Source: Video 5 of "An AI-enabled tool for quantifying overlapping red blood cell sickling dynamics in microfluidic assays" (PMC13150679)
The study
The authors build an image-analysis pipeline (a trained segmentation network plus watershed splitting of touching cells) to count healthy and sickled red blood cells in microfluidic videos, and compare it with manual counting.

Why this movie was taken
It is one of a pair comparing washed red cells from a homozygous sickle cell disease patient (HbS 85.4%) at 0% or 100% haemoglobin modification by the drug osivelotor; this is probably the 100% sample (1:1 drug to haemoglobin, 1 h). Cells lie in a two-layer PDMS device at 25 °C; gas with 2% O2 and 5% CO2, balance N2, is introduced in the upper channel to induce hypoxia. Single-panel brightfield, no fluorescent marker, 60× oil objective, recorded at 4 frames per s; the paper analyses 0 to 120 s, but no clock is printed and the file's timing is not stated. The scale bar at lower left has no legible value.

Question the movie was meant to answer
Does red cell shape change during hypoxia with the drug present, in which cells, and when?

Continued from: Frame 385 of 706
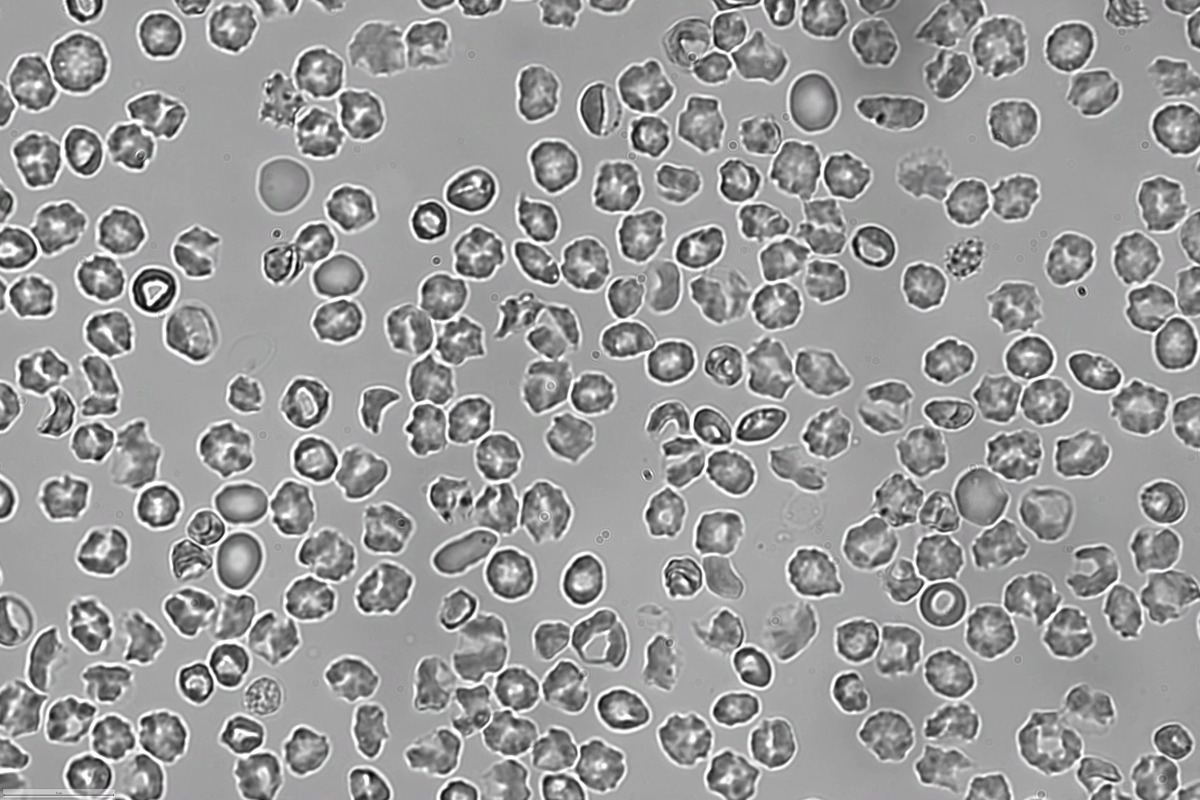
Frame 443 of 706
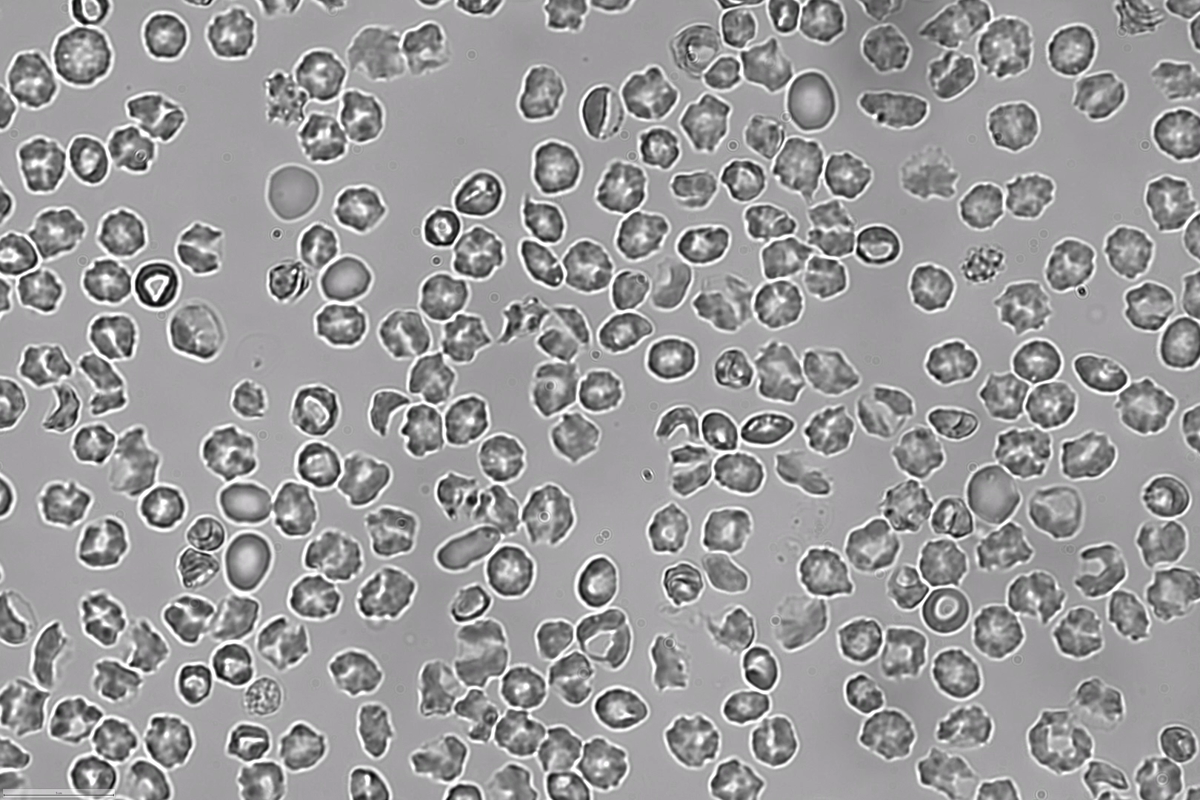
HbS polymerisation starts in no further smooth cell that I can find, but it goes on inside the disc at the edge of the field. Its haemoglobin gathers into a dense, mottled crescent and leaves the rest of the cell as a pale flap bounded by thin, angular membrane. This looks like a gel contracting or growing at one side and drawing haemoglobin out of the remainder, so the cell is sickled but not lysed. It confirms a late, slow conversion and suggests what the faint fringes beside other late crescents are: haemoglobin-poor membrane. The two touching ovals, the elongated cell and the other broad, even-toned discs stay smooth, which continues to fit HbF, donor HbA or dilute HbS.

Sickled cells hold their scallops and facets while the field shifts, as expected if polymer keeps their interiors stiff. The loose triangular cell settles into a crescent profile and drifts against a scalloped neighbour; contact alone does not show adhesion. A faint, empty outline nearby, probably the membrane ghost of a haemolysed cell, nearly disappears. It probably moved out of focus, and nothing here shows a cell lysing.

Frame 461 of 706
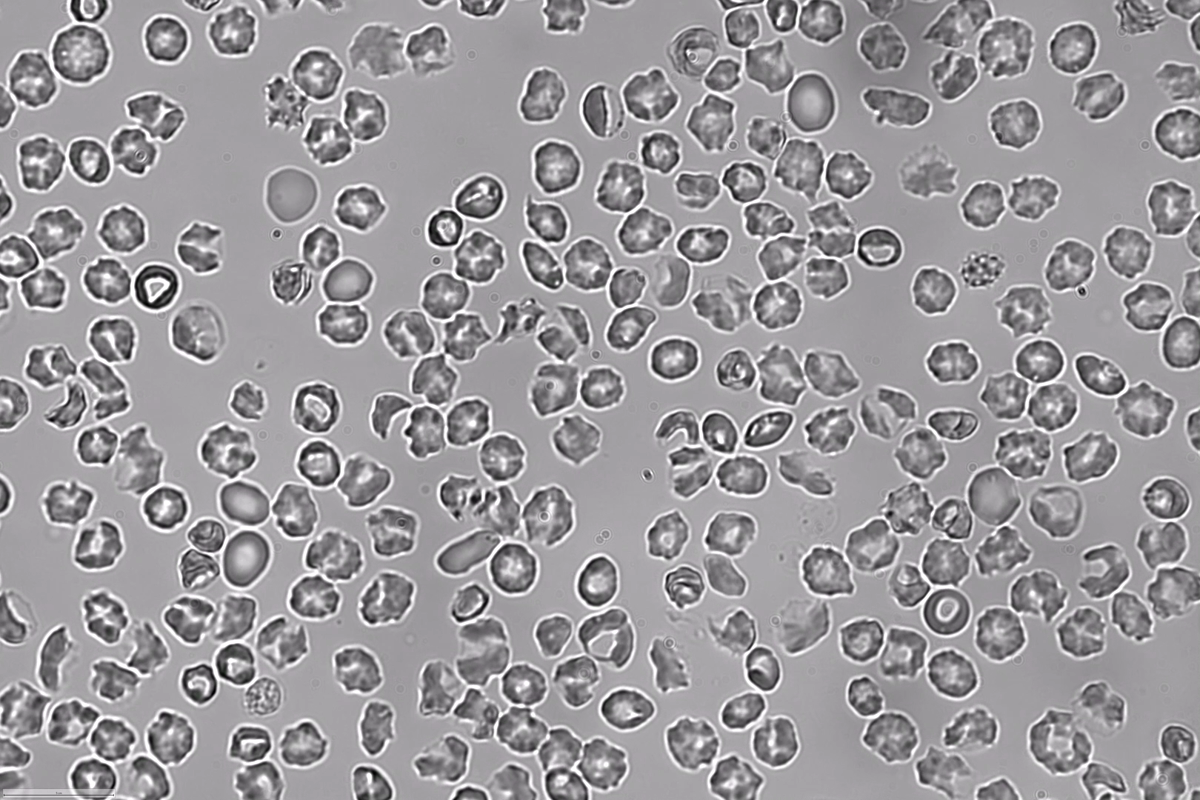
HbS polymerisation stays at its plateau: I find no clear new conversion, and no sickled cell relaxes back toward a disc. The scalloped and faceted cells keep their individual outlines even as small movements of the field nudge them. That fits stiff polymer still holding their membranes, and probably oxygen still too low for the fibres to melt, although this short interval is a weak test.

The two ovals, the elongated cell and the other broad, even-toned discs also stay smooth among sickled neighbours, so their resistance now spans a little more time without revealing its cause. The small crescent cell stays close against its scalloped neighbour and shifts profile slightly, which still looks like rocking in weak flow and is not enough to show adhesion. Nothing here changes the view that this is probably the untreated sample, since more than nine in ten of the smooth discs have sickled.

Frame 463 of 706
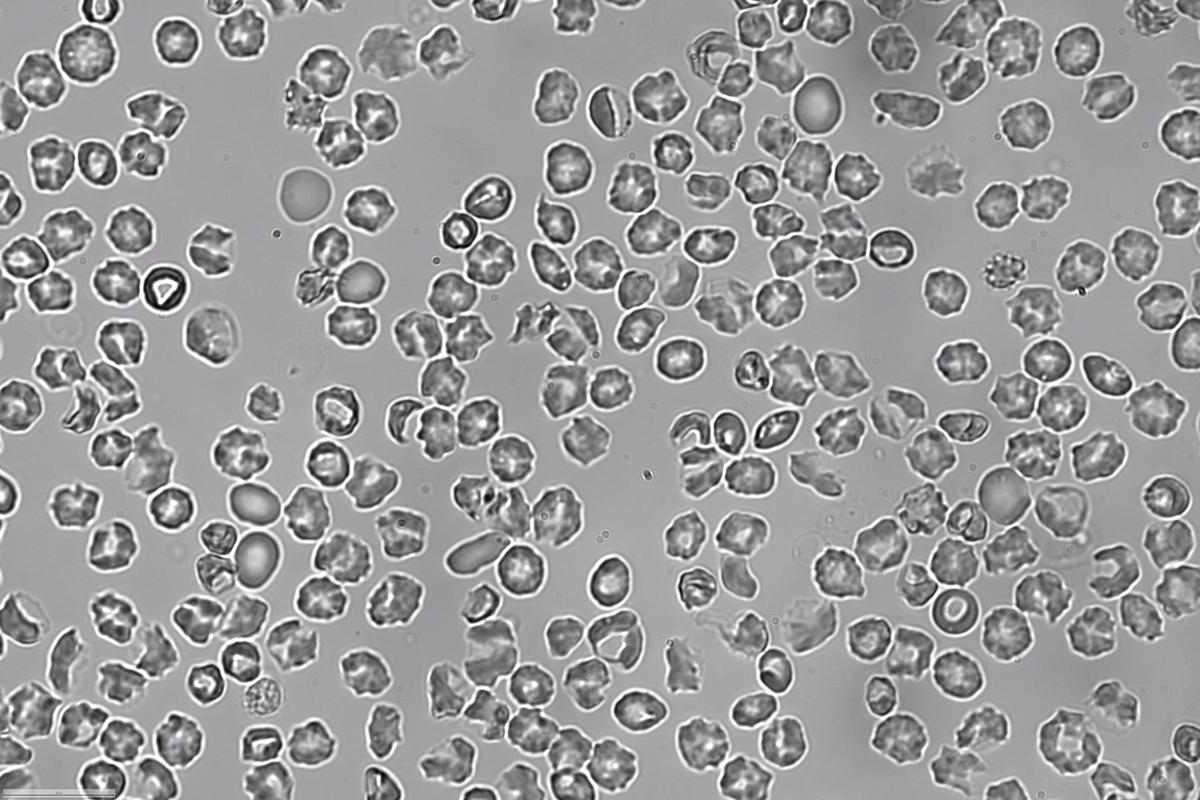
HbS polymerisation shows no new step across these two frames; instead, a sudden push through the fluid or device separates firmly settled cells from loose ones. The push mirrors the early jolt: the cells shift by nearly the same distance, about a quarter of a cell width, in the opposite direction. That pairing suggests the chamber roof or fluid relaxing as gas supply changes, so it may mark the end of the hypoxic gas, though oxygen is not measured. Most cells move together and keep their scallops and facets, while the two touching ovals and the elongated cell stay smooth.

The spiky, crenated and crumpled cells travel roughly twice as far. The crumpled one swings up against a smooth oval, and the spiky one turns to a blunter, knobbly profile. Both probably rolled, since fibres are unlikely to remodel a cell this abruptly just as it is displaced. Their irregular membranes probably leave little contact with the floor, so weak flow moves them easily; the new contact does not show adhesion.

Faint, nearly empty outlines become visible in open fluid, and the ghost among the sickled cells also moves farther than its neighbours. They are probably haemolysed membranes drifting through focus, since no cell is seen lysing.

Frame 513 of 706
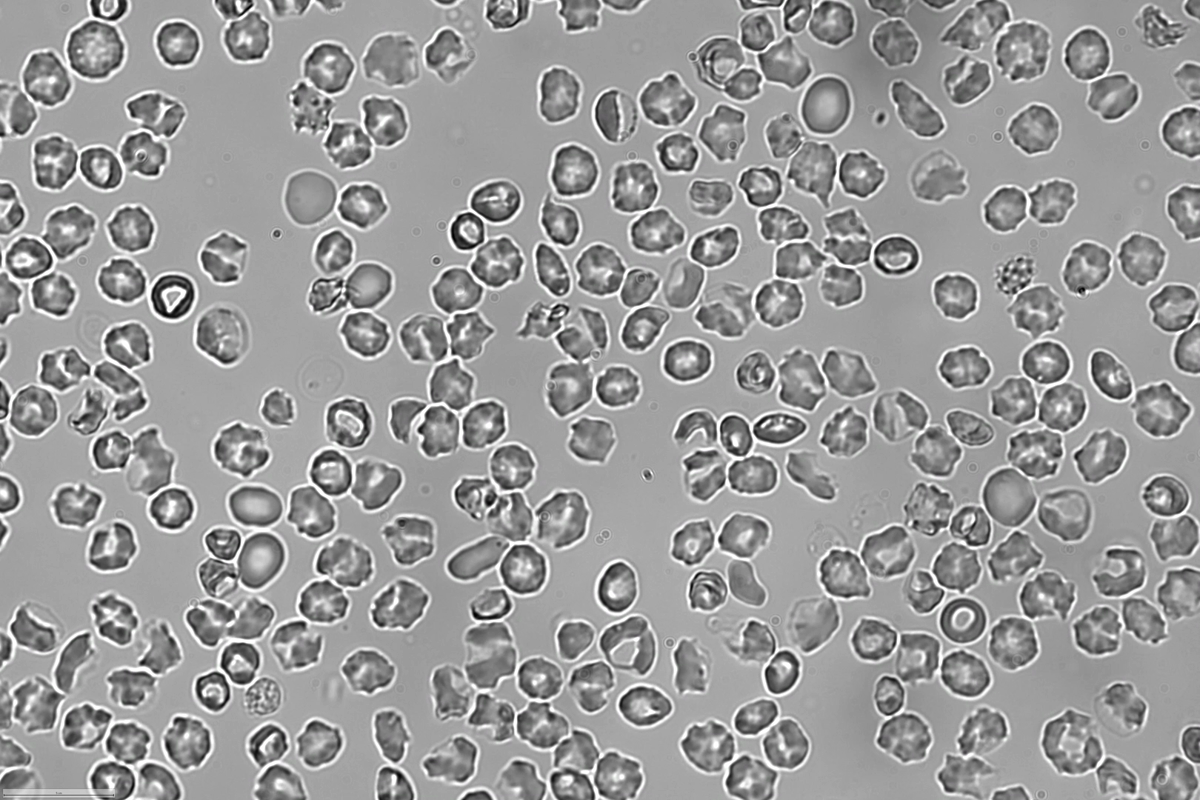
HbS fibres may be starting to melt in a minority of cells, which would be the first sign of reversal. Most cells keep their scallops and facets, but near the end of the interval some of the most distorted soften. A pale, ragged cell loses most of its points within roughly the last ten frames, while by the end a deeply notched crescent has filled toward a closed outline and a few other jagged or notched cells are smoother. Several unrelated cells relax together, which argues against rocking alone, though tilt or focus could contribute to any one of them.

If real, this means oxygen is probably returning: haemoglobin regains its R state, the fibres dissolve and the membrane recoils. Softening some 45 frames after the reversed push fits a gas switch at that push followed by the time oxygen needs to diffuse in and bind; the movie cannot confirm this. The two ovals and the elongated smooth cell stay unchanged, and no smooth cell clearly converts.

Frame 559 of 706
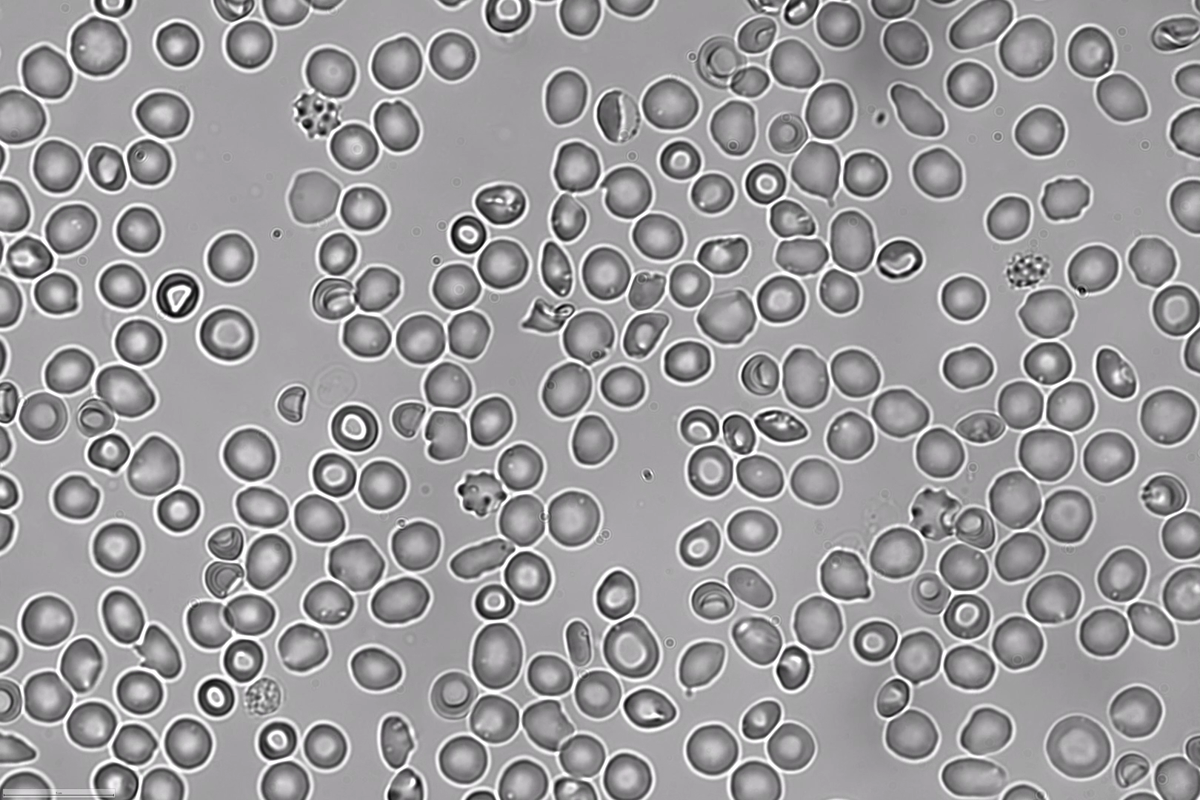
HbS fibres have melted in nearly every sickled cell, confirming the tentative reversal in the last note. Some broad, pale or notched cells relax within the first eight or so frames while most neighbours are still scalloped; nearly all the rest follow within about seven more. Recovery also sweeps across the field: cells at one side smooth out roughly four frames before those at the other, and position predicts melting time while a cell's earlier sickling time barely does. So a front of returning oxygen probably sets most of the timing, with the amount of polymer a smaller influence in the earliest melters. Restored R-state haemoglobin dissolves the fibres and the elastic membrane recoils into a disc. The late crescent with its empty-looking flap refills evenly, so that membrane had never lost its haemoglobin. In other work too, unsickling is much faster and more uniform than sickling [PMC11008125]; melting needs no nucleation delay.

What remains is membrane shape. The horned cell regains its horns, cups and half-domes reappear, and several knobbly cells stay crenated, supporting lasting membrane deformity without polymer. Some smooth holdouts, including a pale disc, turn gently angular, reversing their earlier rounding; withdrawn CO2 could shift pH and volume back.

Such recovery is expected of most HbS cells with or without osivelotor, so it does not identify the sample.

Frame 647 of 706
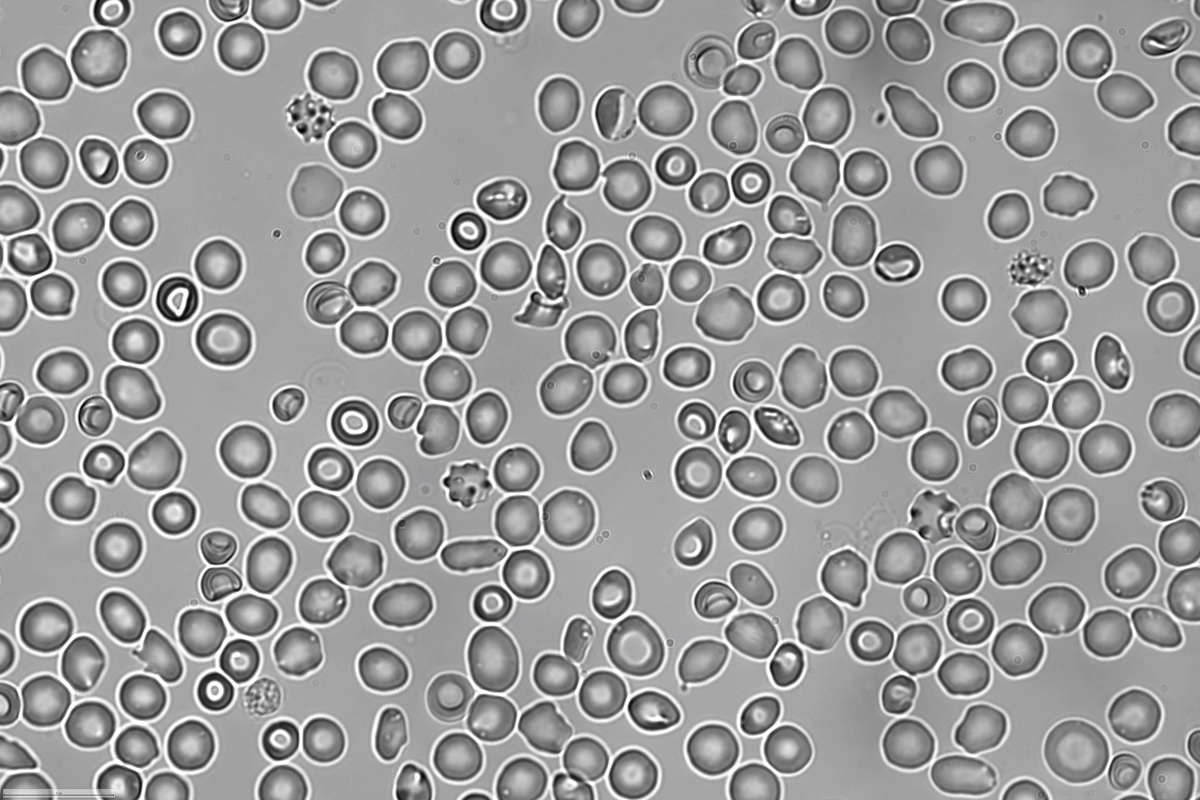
HbS stays depolymerised: the recovered cells hold smooth round or oval outlines throughout this interval, with no scalloping, new crescents or second wave of sickling. That fits oxygen remaining high enough to keep most haemoglobin in the R state, though oxygen is not measured. The recovery is therefore stable, as expected when fibres have dissolved and the membrane skeleton is elastic again.

A few discs turn gradually more angular, including a broad one whose corners sharpen over the first half and then stay. This cell was already polygonal before hypoxia and then sickled, so it is returning to its own starting shape, some tens of frames after its fibres melted. Its even interior makes renewed polymer unlikely; a membrane that keeps its form, tightening as pH and cell volume settle, is a better guess.

Small loose cells mainly change orientation. A half-dome beside the faint ghost turns to a rounder, folded profile, a thin oval cell swings through about a right angle, and two overlapping discs separate. The spiky cells stay crenated and the horned cell keeps its horns while shifting slightly, so their deformity outlasts the polymer.

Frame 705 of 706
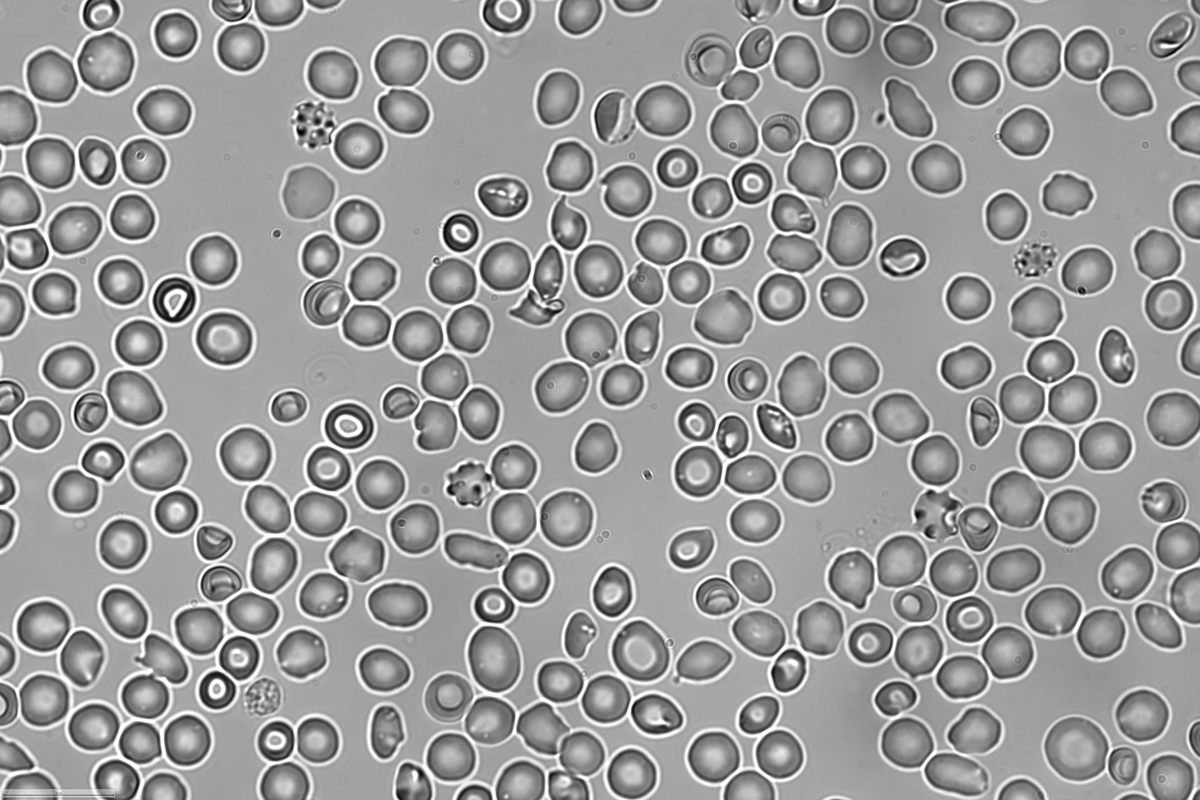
HbS stays depolymerised to the end: the recovered discs keep even interiors and smooth or gently angular outlines, with no new scallops or crescents. Oxygen has probably stayed high enough to keep the fibres dissolved. The pale polygonal disc and other angular cells keep their corners, so whatever tightened their membranes is not quickly reversed.

Small cup-like cells still turn loosely. One becomes a pointed, triangular cup over the first half, and the small cell beside a spiky neighbour shifts from rounded to tapered. Their neighbours stay smooth, so rolling is likelier than renewed polymer. The spiky cells remain crenated.

If the file runs at the recorded 4 frames per second, the second, reversed push falls near 116 s, close to the end of the paper's 120 s analysis, which supports a return to oxygen there. Most cells here sickled and then recovered, so they were not protected. In the paired movie, fewer than one in five smooth discs roughen before the gas returns, and much later. The simplest reading is that this is the untreated sample and the other received osivelotor, though neither file carries a label.

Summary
Low oxygen shifts HbS to its T state, and after a delay it polymerises into stiff fibres that deform the membrane. Returning oxygen dissolves the fibres and the elastic membrane recoils. Times assume the file runs at 4 frames per second.

The first smooth discs turned mottled at about frame 47 (12 s), some 6 s after a jolt at frame 23. About 30% had sickled by frame 66 (16 s), nearly two-thirds by frame 87 (22 s), over 90% by frame 143 (36 s) and about 95% by frame 199 (50 s). Most conversions took only 1 to 2 s, so the spread lies in the delays, probably reflecting HbS concentration and HbF content. A few very late discs, up to about frame 385 (96 s), changed slowly. Sickled cells held their shapes until shortly before frame 513 (128 s), when a few softened. Nearly all recovered between frames 520 and 530 (130 to 132 s), in a sweep across the field, and stayed recovered to the end (176 s). A push at frame 463 (116 s), equal and opposite to the early jolt, probably marks the gas switching back. Oxygen was never measured.

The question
Cell shape clearly changes during probable hypoxia: compare frames 1, 87 and 143. Most round and oval discs, and eventually the horned cell, sickle, mainly between 13 and 36 s; a few broad, even-toned discs, two touching ovals and an elongated cell resist. Frames 385 and 463 show the plateau, and frames 559 and 705 the recovery.

It probably does not show the drug at all. In the paired movie, about 2 to 3% of smooth discs had roughened by frame 87 and at most about one in five by its plateau, against about 63% and over 90% here. This file therefore looks like the 0% sample and its partner the 100% sample, the reverse of the assumed labels. If so, the pair shows osivelotor delaying and greatly reducing sickling without abolishing it. The files are unlabelled, each is one field, and equal gas exposure is assumed.

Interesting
First, sickling is staggered cell by cell with no clear gradient across the field, while melting takes about 2 s and follows position. Nucleation delay, which in other work depends on roughly the 30th power of haemoglobin concentration [PMC7334536], probably sets the first and oxygen supply the second. I am confident of the pattern, less of the cause. Single-cell haemoglobin absorption and saturation imaging would test it.

Second, late sicklers change slowly and differently. One draws its haemoglobin into a single dense crescent, leaving a pale membrane flap, then refills to an even disc. I am confident of the sequence; one or few nuclei is a guess. Polarised-light imaging of fibre domains, followed by HbF staining, would test it.

Third, the horned cell, several crenated cells and a broad polygonal cell regain their original deformities after their fibres melt, suggesting shape memory in the membrane skeleton. A pale disc that never sickles also rounds during hypoxia and becomes angular again afterwards, so CO2-driven changes in pH and volume may contribute. I am fairly sure of the recovery; the mechanisms are guesses. Cycling CO2 at constant oxygen, and repeated hypoxia with spectrin imaging, would separate them.

